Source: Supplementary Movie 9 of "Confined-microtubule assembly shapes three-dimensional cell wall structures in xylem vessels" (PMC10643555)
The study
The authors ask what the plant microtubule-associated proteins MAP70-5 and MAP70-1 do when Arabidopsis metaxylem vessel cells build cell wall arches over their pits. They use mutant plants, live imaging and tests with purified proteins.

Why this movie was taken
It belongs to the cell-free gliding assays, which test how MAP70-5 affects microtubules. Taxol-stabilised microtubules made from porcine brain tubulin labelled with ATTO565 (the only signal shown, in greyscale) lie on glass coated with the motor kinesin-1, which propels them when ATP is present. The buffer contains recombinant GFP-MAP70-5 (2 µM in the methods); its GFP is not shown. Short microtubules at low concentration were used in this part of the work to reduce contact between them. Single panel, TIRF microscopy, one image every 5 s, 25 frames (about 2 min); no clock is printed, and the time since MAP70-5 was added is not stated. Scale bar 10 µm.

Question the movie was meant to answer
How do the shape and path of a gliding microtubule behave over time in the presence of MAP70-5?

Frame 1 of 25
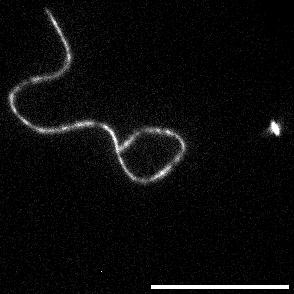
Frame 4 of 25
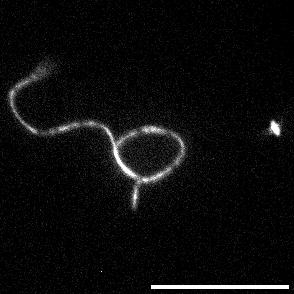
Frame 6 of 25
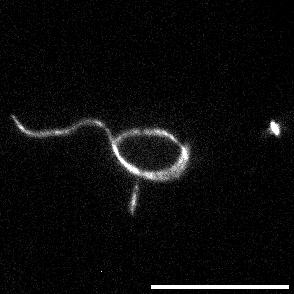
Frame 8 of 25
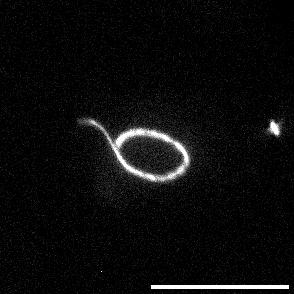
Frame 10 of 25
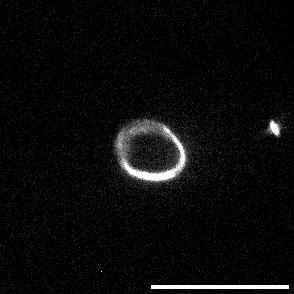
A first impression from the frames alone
The front crosses its own shaft, stalls just beyond it, and appears to be severed at the crossing while the rest turns into the loop. Seen: between frames 3 and 4 the bright front is replaced by a piece reaching about 2.4 µm farther in the direction it was heading, which matches one normal gliding step. From frame 4 to 6 this piece advances only a few tenths of a µm while the tail keeps feeding in, and the doubled signal now grows around the loop. Inference: the leading tip was pinned, for example by an inactive motor, and motors behind bent the shaft until it broke at the crossing; the new front was then redirected along its own side. Pinning followed by buckling or spiralling is known in gliding assays. If correct, the coil was triggered by a pinned and broken tip, a separate route from MAP70-5-driven curving. The piece sits on motor-coated glass without gliding, which supports pinning.

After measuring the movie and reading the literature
Gliding microtubule loses its tip, closes into ring
In one filmed event, a motor-driven microtubule that had looped back onto itself appears to have lost its front 2 micrometres where it left its own side; the rest followed the filament's own side into a ring, while the lost tip sat almost still for about 10 s and then drifted off.

Movie 9 is the paper's example of a single microtubule becoming a ring when MAP70-5 is present. The reader saw a short piece outside the loop at frame 4 and proposed that the tip was pinned and severed. This is one event. Severing is well supported, pinning moderately, and a separate route to coiling is not. Faster filming, a MAP70-5 channel and a with/without count of breaks would be needed for cause, and none can be done here.

Seen: uneven label serves as a ruler, and tail speckles line up between frames 1 and 6 (r 0.92 or more; frame 7 had to be set by eye). Tail to front is about 32 µm before the event. In frame 4 it is 30.1 µm to the junction plus a 2.2 µm piece. In frames 5 to 7, without the piece, it is 29.1 to 29.7 µm by eye, or 29.2 to 30.2 µm from where doubled signal ends. The front lost roughly the piece's length. The piece is as bright as the shaft, against a lengthwise split. It creeps 0.2 µm per frame while the shaft moves about 2.5 µm, then turns, blurs and leaves.

Against: the cut is unseen, a fading streak persists at the piece's base, and doubled-signal ratios scatter from about 1.6 to 2.8. A TIRF gap is not proof of a break: in control Movie 7 a similar gap is bridged by a faint lifted section. The length test makes a hidden link unlikely, not impossible.

The order differs from the reader's. The front touched its own shaft in frame 1, almost stalled (0.36 µm), ran alongside for about 2 µm by frame 3, then left where the loop curves away, and was lost there. Looping and self-alignment came first. Inferred only: the break removed an escaping tip and let the stump follow its own side. A temporary hold on the tip is likelier than not, but the blurred leading end in frame 7 speaks against a firm pin.

Fig. 6h shows the piece without comment. Its 0 to 25 s panels match movie frames 1, 4, 6, 7, 8 and 9, so printed times and the 5 s interval disagree.

Breakage behind a stuck tip is well known: 111 of 116 breaks in PMC9719553. New here is only the setting, a self-contact ending in a ring. No second case appeared in four other gliding movies, sampled only. It is a caution about the paper's example ring, not a new mechanism.

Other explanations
1. Separate fragment landing beside the loop (about 5%). For: 5 s gaps. Against: in frame 4 it starts on the predicted path one step ahead, and the filament is afterwards short by about its length.
2. Still connected through an out-of-focus or hairpin segment (about 5%). For: base streak in frames 5-6; TIRF hides lifted shaft, as in control Movie 7 frames 48-64 where a gap carries a faint lifted bridge; some local ratios reach 2.5-2.8. Against: typical ratio is near 2, not 3; the stump front moves away; the piece drifts off.
3. Lengthwise splitting into a protofilament bundle, known with GFP-kinesin (about 5%). Against: brightness equals the shaft and the front lost length.
4. Tip not pinned but lifted off motors and left behind when the shaft snapped (about 30% as the cause of stalling). For: it later floats off. Against: sharp and nearly fixed in angle for 10 s.
5. Light damage weakened the shaft (possible contributor; untested).
6. MAP70-5 zippering of the shaft onto its first lap made the kink (about 40%, compatible with pinning). For: about 2 µm alignment before the break. Against: MAP70-5 not imaged; no matched control.

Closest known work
NEAREST: PMC9719553 (opened): taxol microtubules on kinesin-1; 111 of 116 breaks followed pinning of the leading tip, mostly by bending, without severing enzymes. Same: assay, held tip, break behind it. Left as new: only the setting, a break at a self-contact with the stump then following its own side into a ring, with a plant MAP present, in 1 event.
PMC5175155 (opened): GFP-kinesin splits microtubules lengthwise from the leading end. Differs: lengthwise, about half-intensity pieces that keep moving.
PMC13159159 (opened): kinesin-driven buckling breaks microtubules at curved sites. Differs: biotin-anchored seeds; no ring from a broken tip in the passages read.
PMC12056559 (abstract only): simulated spiralling and beating of pinned filaments.
PMC10643555 (source, opened): shows the piece in Fig. 6h without describing it.

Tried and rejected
Integrated tubulin before and after frame 4: no usable answer, since totals vary with focus and threshold (364k-491k). Automatic tracking of short filaments: control Movie 7 failed (scale bar misread at 0.400 µm/px, no tracks); Movie 8 gave 4 tracks, only 2 near the piece's size. Frame 7 speckle registration failed (r=0.01). Apparent snap in control Movie 7 frames 48-64: rejected as a break, a faint lifted bridge joins the halves. Movie 8 corner tangle: a second filament meeting a stationary one, ending in separation, not a match.

